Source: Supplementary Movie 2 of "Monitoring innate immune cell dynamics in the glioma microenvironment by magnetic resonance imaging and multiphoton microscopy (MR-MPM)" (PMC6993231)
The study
The authors implant Gl261 glioma cells in the mouse frontal cortex under a chronic cranial window and use fluorescent iron oxide nanoparticles, visible by both MRI and microscopy, to follow innate immune cells in the tumor microenvironment.

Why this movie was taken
It belongs to the live multiphoton imaging of the tumor after intravenous nanoparticle injection. The mouse is most likely Cx3cr1-GFP +/- under isoflurane: green marks myeloid cells (monocytes, macrophages and microglia), red is the nanoparticle CLIO-TAMRA, and overlap looks yellow-orange. The Gl261 cells in these mice are not fluorescent. Single merged panel; white arrowheads, present in the first frame and absent from the last, are not explained in the caption. The text links this movie to blood vessels and circulating cells, but nothing in the frames labels a vessel. No clock is printed; frame interval and exact time after injection are not given. The scale bar has no printed length (20 µm in the related still figures, so probably but not certainly the same here).

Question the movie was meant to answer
How do green cells and red nanoparticle signal behave over time in and around tumor vessels, do any cells carry red signal, and do they move or stay in place?

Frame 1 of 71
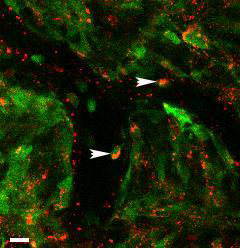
The glioma has drawn in a dense myeloid population, and this movie asks which of its members carry injected nanoparticle and whether they stay or travel. In a Cx3cr1-GFP mouse, GFP marks microglia, macrophages and monocytes alike, so only position and shape hint at identity; the tumor cells themselves are dark. From other work, dextran-coated iron oxide circulates in plasma, leaks through abnormal tumor vessels and is endocytosed by phagocytes, while monocytes can also load it in blood.

Large or elongated GFP cells, probably macrophages or microglia, crowd the tissue, and many overlap with clustered CLIO-TAMRA, consistent with uptake into endosomes and lysosomes, though single-plane overlap cannot prove internalization. Between them runs a branching, nearly signal-free space, probably a vessel lumen. If so, little free nanoparticle remains in plasma, suggesting that much has already cleared or been taken up. Puncta strung along one border may sit in endothelial or perivascular cells.

Within this space lie small, compact cells: the two at the arrowheads carry CLIO-TAMRA, the lower with clear GFP beside it, while others show GFP with little nanoparticle. They could be monocytes held at the wall, patrolling or passing through; one frame cannot tell.

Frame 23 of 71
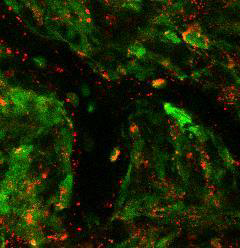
The two nanoparticle-carrying cells stay in the presumed lumen while changing shape, which fits monocytes crawling on or held at the vessel wall better than cells free in flowing blood, which would normally be swept away. The upper cell has shifted a fraction of its length along the nearby border and lengthened. The lower one has barely moved but is slimmer and more elongated. CLIO-TAMRA remains with both, and the upper cell now shows clearer GFP overlap, strengthening the case that it too is a loaded myeloid cell. In other vessels, Cx3cr1-high patrolling monocytes crawl using integrins such as LFA-1; whether these cells do is a guess.

Small GFP cells with little nanoparticle also shift slightly or change brightness, perhaps moving through the focal plane. Larger tissue cells and the puncta along the border keep their places, so sideways tissue drift does not explain the upper cell's shift. The opening image is held still while the arrowheads fade, so this change is recent and its speed cannot be judged.

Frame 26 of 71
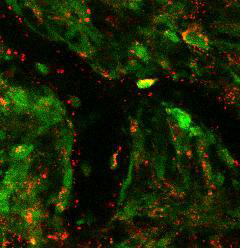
The upper nanoparticle-loaded cell is crawling along the presumed vessel wall: it advances at each step, nearly a body length in all, while puncta beside it and along the border stay put. Its broad, GFP-rich end leads and a narrow tail trails, the polarity expected of an actin-driven leukocyte with a contractile rear. CLIO-TAMRA travels with it, mostly toward the wall side and rear, which supports carried, probably endocytosed particle. Its rising GFP may partly reflect more of the cell entering the focal plane.

The lower cell stays nearly in place but thins, its CLIO-TAMRA resolving into a string of puncta with one set apart. It could be stretching from an anchored point or tilting out of focus; shedding of particle is not established.

The bright GFP cell bordering the lumen draws back its tip while its body thickens, probably retraction. Two small GFP cells in the lumen dim sharply between neighbouring frames, but a faint, blurred GFP trace lingers where they were and edges on into the stem at a crawler's pace. At least one has therefore probably sunk out of the focal plane while still held near a wall, and has not been swept away.

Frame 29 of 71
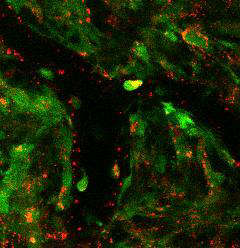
Several myeloid cells are now crawling inside the presumed vessel, and carrying nanoparticle is not required for it. The upper loaded cell advances by more than half its length, then draws in its narrow tail and rounds up, as expected when actomyosin contraction frees the rear. CLIO-TAMRA stays packed in that rear half, so the load travels with the cell.

The lower cell also proves motile. It stretches by a thin strand toward a punctum, separates from it, then shortens and slides along the wall. That punctum stays put in line with the other wall puncta, so it is probably wall-associated rather than shed, though deposition is not excluded.

Along the opposite wall, a GFP cell with little nanoparticle brightens into focus and moves the same way, trailing a tail. Another small GFP cell and the upper crawler approach the junction from opposite branches, possibly following flow, whose direction is unknown.

The bright bordering cell extends its tip again, so its earlier withdrawal was probably reversible probing.

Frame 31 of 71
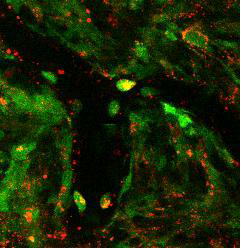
The myeloid cells keep crawling, and their directions now form a pattern: cells in both upper branches advance toward the junction, while the two lower cells move away from it, each by about one or two body lengths. That would suit two branches draining into one, as in a venule, but leukocytes can also crawl against flow.

The lower loaded cell broadens and shows clear GFP, supporting myeloid identity, though wall puncta it has reached may add to its CLIO-TAMRA. The cell on the opposite wall loses its tail and reveals clear CLIO-TAMRA along one side, so my earlier description of it as carrying little nanoparticle was incomplete; its load was probably out of plane.

A GFP cell appears abruptly below the junction, perhaps arrested from blood or entering focus. The brief GFP streak beneath it is probably a cell flowing past during the line scan, which strengthens the lumen interpretation and highlights how slowly the crawlers move.

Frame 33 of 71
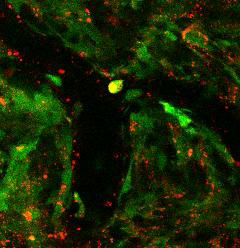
The upper loaded cell keeps crawling into the junction, and its CLIO-TAMRA now lies mostly toward the leading end, with GFP showing clearly in a short pointed rear. It rounds up first, then forms this teardrop shape, so the load was not fixed in the rear half as I suggested; the vesicles probably shifted, or the cell rolled or turned, while keeping its cargo. A GFP cell with little visible nanoparticle follows it along the same branch, and the one in the opposite branch also advances, trailing a tail, so the convergence persists.

The rounder lower cell disappears in one step, leaving a cluster of CLIO-TAMRA puncta on the wall. The same cluster was already there, about as bright, before the cell reached it, so these puncta belong to the wall and need not have been deposited by the cell. Its neighbour on the other wall thins and bends, perhaps stretching from a held rear or leaving focus.

The GFP cell below the junction also vanishes, consistent with a brief arrest and release or passage out of plane.

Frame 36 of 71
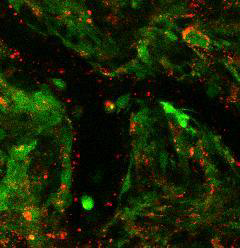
The loaded cell continues past the junction into the stem, but slows after one larger step and probably tilts or sinks out of the focal plane. Its GFP and CLIO-TAMRA dim together and its outline shrinks, which argues against selective loss of cargo; the thinner section that remains shows separate nanoparticle clusters, as endosomal or lysosomal packets would. The GFP cell behind it keeps crawling and nearly closes the gap, while the one in the opposite branch edges forward and shortens its tail.

The bent lower cell is gone within one frame, so detachment or loss of focus fits its earlier thinning. Near the same site, a bright, round GFP cell without visible CLIO-TAMRA appears abruptly. It is probably a different monocyte, newly arrested and not yet polarized, though a cell rising into focus would look alike. A nanoparticle-bearing object visible near the junction for one frame may be a passing loaded cell. The wall puncta stay put throughout.

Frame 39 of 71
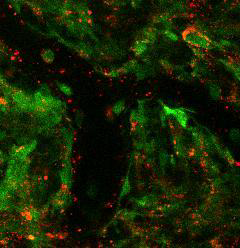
The crawling traffic persists while two rounder cells show much briefer contact with the vessel. The GFP cell in the left upper branch advances steadily toward the junction, covering over half its length. A faint, out-of-focus GFP cell in the stem creeps away from the junction, fitting the earlier pattern. Such slow, continuous motion suggests maintained wall adhesion with rapid bond turnover, though the molecules are unseen.

The loaded cell barely advances, and its follower nearly touches it. It loses most of its visible GFP while a blurred CLIO-TAMRA patch remains, so the two signals no longer dim together; the cell probably turned or sank, leaving its cargo-rich part in view.

The bright round cell in the stem disappears at the next frame, so it was probably passing or only briefly tethered, not firmly arrested as I suggested. A rounded GFP cell with CLIO-TAMRA at its edge then appears in the left branch, possibly another loaded monocyte from blood. The bright bordering cell shortens its rear process but stays put.

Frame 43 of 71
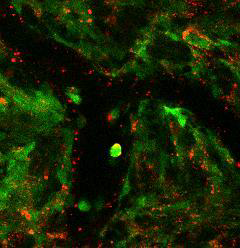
A myeloid cell that has been creeping down the stem out of focus now probably comes into view, alongside the steady crawlers. Low in the stem, a GFP cell brightens sharply beside the puncta-lined wall, less than a body length beyond the last position of the faint stem cell and on the same path, and no faint cell is left behind. It then moves on by a small step per frame. That fits a continuing wall-bound crawler better than a cell freshly arrested from blood, though a newcomer cannot be fully excluded.

Another GFP cell appears mid-stem, and one frame later a much brighter cell with CLIO-TAMRA capping one edge lies at nearly the same place. A dim GFP patch just beyond it suggests two cells and not one settling into focus; the loaded one may be passing or briefly held.

The left-branch crawler keeps creeping toward the junction, and a GFP cell with CLIO-TAMRA joins it abruptly from behind. The loaded cell seen upstream vanished earlier, so I cannot link the two. In the opposite branch, a rounded cell takes larger steps toward the junction, then disappears.

The earlier loaded crawler inches down the stem with its CLIO-TAMRA becoming more compact, while its follower closes in and dims, probably leaving focus. Cargo transfer between them is not shown.

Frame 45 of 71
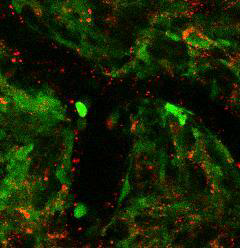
The loaded mid-stem cell is gone by the next frame, so it was probably passing or tethered only briefly; detachment into flow or loss of focus would look alike. The rounded cell low in the stem behaves differently: it keeps to the wall, shifts about half its width away from the junction and becomes less round. Its steps match those since it came into focus, so it is probably still crawling on maintained, integrin-type adhesion, with its polarity becoming easier to see.

At the corner of the left branch, the GFP crawler takes a small step, then a much brighter oval cell lies about half a body length farther into the stem and the crawler is no longer seen behind it. The oval is therefore probably the same crawler entering better focus or loosening from the wall, though a new arrival is possible. It shows no clear CLIO-TAMRA, and the nanoparticle-bearing signal behind the crawler fades away, so that load may belong to a separate cell. Just beyond the corner sits another cell, dim and rounded with diffuse CLIO-TAMRA, which has been creeping slowly round the corner.

The earlier loaded crawler still inches down the stem, its blurred CLIO-TAMRA ahead of faint GFP. Wall puncta stay put.

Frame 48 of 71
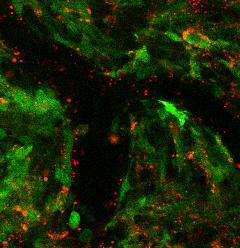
GFP cells along the same wall now show the contrast between loose and firm contact. The bright oval cell leaves the corner, travels about two body lengths down the stem, then less than one while dimming, and is gone by the next frame. That uneven, fast movement fits rolling or transient tethering, perhaps on selectin-type bonds, though the molecules are unseen. The left-branch crawler does not reappear behind it, so the oval cell was probably that crawler letting go of the wall. The faint cell that remains at the corner is a different one: it was already there, carries diffuse CLIO-TAMRA and keeps creeping slowly into the stem.

The lower cell advances by small, regular steps and lengthens along the wall, as a persistent polarized crawler would. A second, dim GFP cell appears beside it before the oval cell vanishes, so it is separate.

The loaded crawler's CLIO-TAMRA sharpens and advances about a cell width, outpacing the faint GFP behind it. That GFP may therefore belong to the follower, not the crawler's rear. The bright bordering cell again extends a pointed tip toward the junction while its body stays anchored.

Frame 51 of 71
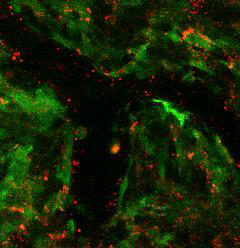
The loaded cell's GFP and CLIO-TAMRA come back into register: by the end they share one compact spot, so the nanoparticle is again most simply read as cargo of a myeloid cell. It takes one larger step down the stem and then slows, while the faint GFP behind it fades, which supports assigning that GFP to the follower. The cell has probably rotated or come into better focus; new GFP synthesis would be too slow to explain the change.

The cell low in the stem draws its junction-facing end into a thin tail, then retracts it as the body moves away, the usual adhesion release and rear contraction of a crawling leukocyte. It also angles toward the tissue and dims. It may be following the wall's curve or leaving focus; crossing the wall is not shown.

The bright bordering cell slims as its tip grows along the lumen edge, with its far end anchored, as in process extension without migration. The wall puncta remain.

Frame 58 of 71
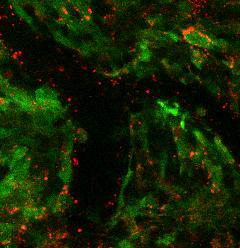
The nanoparticle-loaded cell appears to pass from slow crawling to release. It moves down the stem in larger steps, up to about half a body length, grows from a small spot to a bright, smooth round cell, then is gone within one frame. Rounding and sudden loss suggest that adhesion weakened and it let go into flow, although rising through and out of the focal plane would look alike. GFP fills the cell as it rounds, with CLIO-TAMRA overlapping most of it, strongly supporting a loaded myeloid cell whose body had been largely out of plane.

Two slower cells stay behind. The dim, rounded cell with mixed GFP and CLIO-TAMRA still sits on the left stem wall just beyond the corner and creeps on by only a fraction of its width. The follower remains as a faint GFP trace near the opposite wall, almost stationary. The cell low in the stem fades away, its fate unresolved. In the right branch, a faint round cell with some CLIO-TAMRA appears and seems to shift toward the junction, renewing the convergence.

The bright bordering cell withdraws its tip, sprouts a side process and thins until its rear looks separate. This is probably remodeling of an anchored cell, though a slight focus shift, also suggested by changes in the surrounding tissue, may hide the connection.

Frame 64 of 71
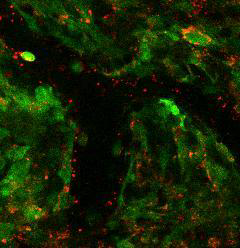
The vessel keeps delivering myeloid cells, but most contacts are brief, while two long-held cells go on creeping. Two GFP cells appear abruptly in the stem, the upper with CLIO-TAMRA at one end. By the next frame only a faint trace with some nanoparticle remains near the upper one, and soon that is gone too, as expected for cells passing or weakly tethered, or leaving focus.

By contrast, the faint follower near the right wall brightens again and resumes moving, covering about one body length down the stem. It is probably the same cell that trailed the loaded crawler into the junction, since its faint trace can be followed across the pause. It has thus outlasted the loaded cell it followed, which suggests adhesion with slow bond turnover and a temporary halt. The loaded cell on the opposite wall creeps only slightly away from the junction. Both look rounded and weakly polarized.

At the end, a bright oval GFP cell with overlapping CLIO-TAMRA arrives in the left branch, with a dimmer round cell ahead. Part of the oval cell's apparent load belongs to wall puncta already there, and one frame cannot show whether it has stopped.

The bright bordering cell gathers its branches into one tip aimed at the junction, and its rear looks connected again, so the earlier separation was probably thinning or focus.

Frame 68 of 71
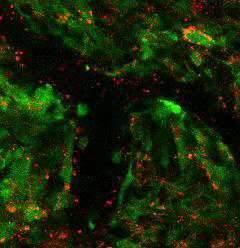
The vessel's two modes of myeloid traffic now appear side by side: fast passage and slow wall-bound creeping. The oval loaded cell leaves the left branch, and its neighbouring wall puncta stay behind, confirming that they were not its cargo. A similar GFP cell with CLIO-TAMRA then lies at the corner of the stem, several body lengths onward. It may be the same cell, rolling or briefly tethered, but a new arrival would look alike. It vanishes by the next frame, as does a larger GFP cell low in the stem.

The two cells on opposite stem walls stay and creep away from the junction, the right one by under a body length, suggesting adhesion with slow bond turnover. Its brighter GFP probably reflects better focus. New GFP cells then appear; a small one low in the stem holds its place for two frames, possibly arrested.

The bright bordering cell becomes a smooth, tapered body as its rear process fades, probably retracting or leaving focus.

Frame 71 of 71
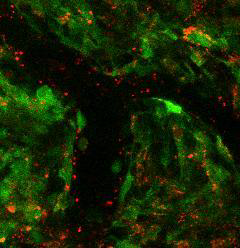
A newly held GFP cell at the left corner of the stem slows and spreads against the wall. It starts round, flattens into a wedge within one step, and shifts under a body length away from the junction in ever smaller steps, nearly stopping by the end. This fits a rolling or loosely held monocyte becoming firmly adherent and spreading as integrin bonds strengthen, though the molecules are unseen; sustained crawling is not yet shown. It carries little clear CLIO-TAMRA of its own; the puncta at its lower end belong to the wall.

Just below it, the loaded cell barely moves, its GFP and nanoparticle signals still mixed, while the right-wall cell creeps about a body length down the stem. In contrast, a very bright oval GFP cell occupies the junction for one frame, and a dimmer cell follows mid-stem for one frame, probably in passage. The small cell low in the stem also disappears, so its contact was probably a brief tether rather than lasting arrest.

The bright bordering cell sends a thin tip toward the junction again, body anchored. Nanoparticle thus remains with stationary tissue cells, wall puncta and some intravascular myeloid cells.

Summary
The glioma's presumed vessel acts as a route on which circulating myeloid cells hold, crawl along and leave the wall, while tissue phagocytes and the vessel border retain nanoparticle. Times are frame numbers only, and the opening image is held still until frame 23. From frames 23 to 36, the upper CLIO-TAMRA-bearing cell crawls along its branch into the junction, polarized and carrying its load. It slows and lies partly out of focus in frames 36–51, then brightens, rounds and is gone at frame 56, probably released into flow or out of plane. Other crawlers are long-lived too. A GFP cell follows it from about frame 30, pauses faintly near the right stem wall, and is probably the cell still creeping there at frame 71. A dim loaded cell creeps round the left corner and along that wall from frame 23 to 71. A third slips down the stem out of focus and probably becomes the cell crawling low in the stem in frames 41–51. Between them, many cells appear for one or a few frames, as if passing or briefly tethered. One slows and spreads on the wall in frames 68–71. The larger tissue cells and most wall puncta keep their places. This fits graded adhesion, perhaps selectin and integrin based, though no molecule is labelled. No cell is seen crossing into tissue.

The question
The movie answers partly. Some GFP cells in the presumed lumen carry CLIO-TAMRA: signal and cell move together from frames 23 to 36 and 49 to 55, and overlap is clear in frames 31, 43 and 53–55. Others show little or none, although a load can lie out of plane. Loaded and apparently unloaded cells both crawl, pause or vanish within a frame, while large tissue cells and most wall puncta hold their nanoparticle in place. Co-movement supports carriage but does not prove internalization. The lumen is inferred from its dark, branching shape and the passing cells. Without a vessel label, z-stack or clock, the movie cannot settle speed, flow direction, where cells loaded, or whether vanished cells detached. Some apparent arrivals were slow cells changing focus, so a sudden appearance is weak evidence for arrest from blood.

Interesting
First, movement is one-way: all seven crawlers that can be followed approach the junction or move down the stem, and none reverses (frames 23–71). Cells that seem to jump, such as the oval one in frames 45–47, go the same way, so the crawlers probably move with flow in a converging venule. This is notable because patrolling monocytes in small vessels typically crawl regardless of flow direction (PMC8485030), and in inflamed mouse spinal cord about 20–35% of crawling Cx3cr1-GFP cells go against it (PMC5332504). I am sure of the bias, but unsure of its cause. Labelled plasma with line scans would give flow direction, and blocking LFA-1, on which venular patrolling depends in other tissues (PMC5742122), would test adhesion.

Second, CLIO-TAMRA puncta line both stem walls. Most stay as cells pass, and the right-wall cluster is there before a loaded cell reaches it (frames 23–34), so deposition is not needed to explain it. A few on the left wall slide slowly by about a cell width (frames 29–42 and 62–71), as vesicles inside endothelial or perivascular cells might. Their location is a guess. CD31, pericyte and CD206 staining with electron microscopy would locate them, and monocyte depletion would test deposition.

Third, the bright GFP cell at the junction repeatedly extends and withdraws a tip along the lumen while its body stays anchored (frames 26–71). It may be a perivascular macrophage or microglial cell surveying the vessel. Remodeling is likely, sampling speculative. Fast z-stacks with labelled plasma could show whether the tip enters the lumen and takes up tracer.

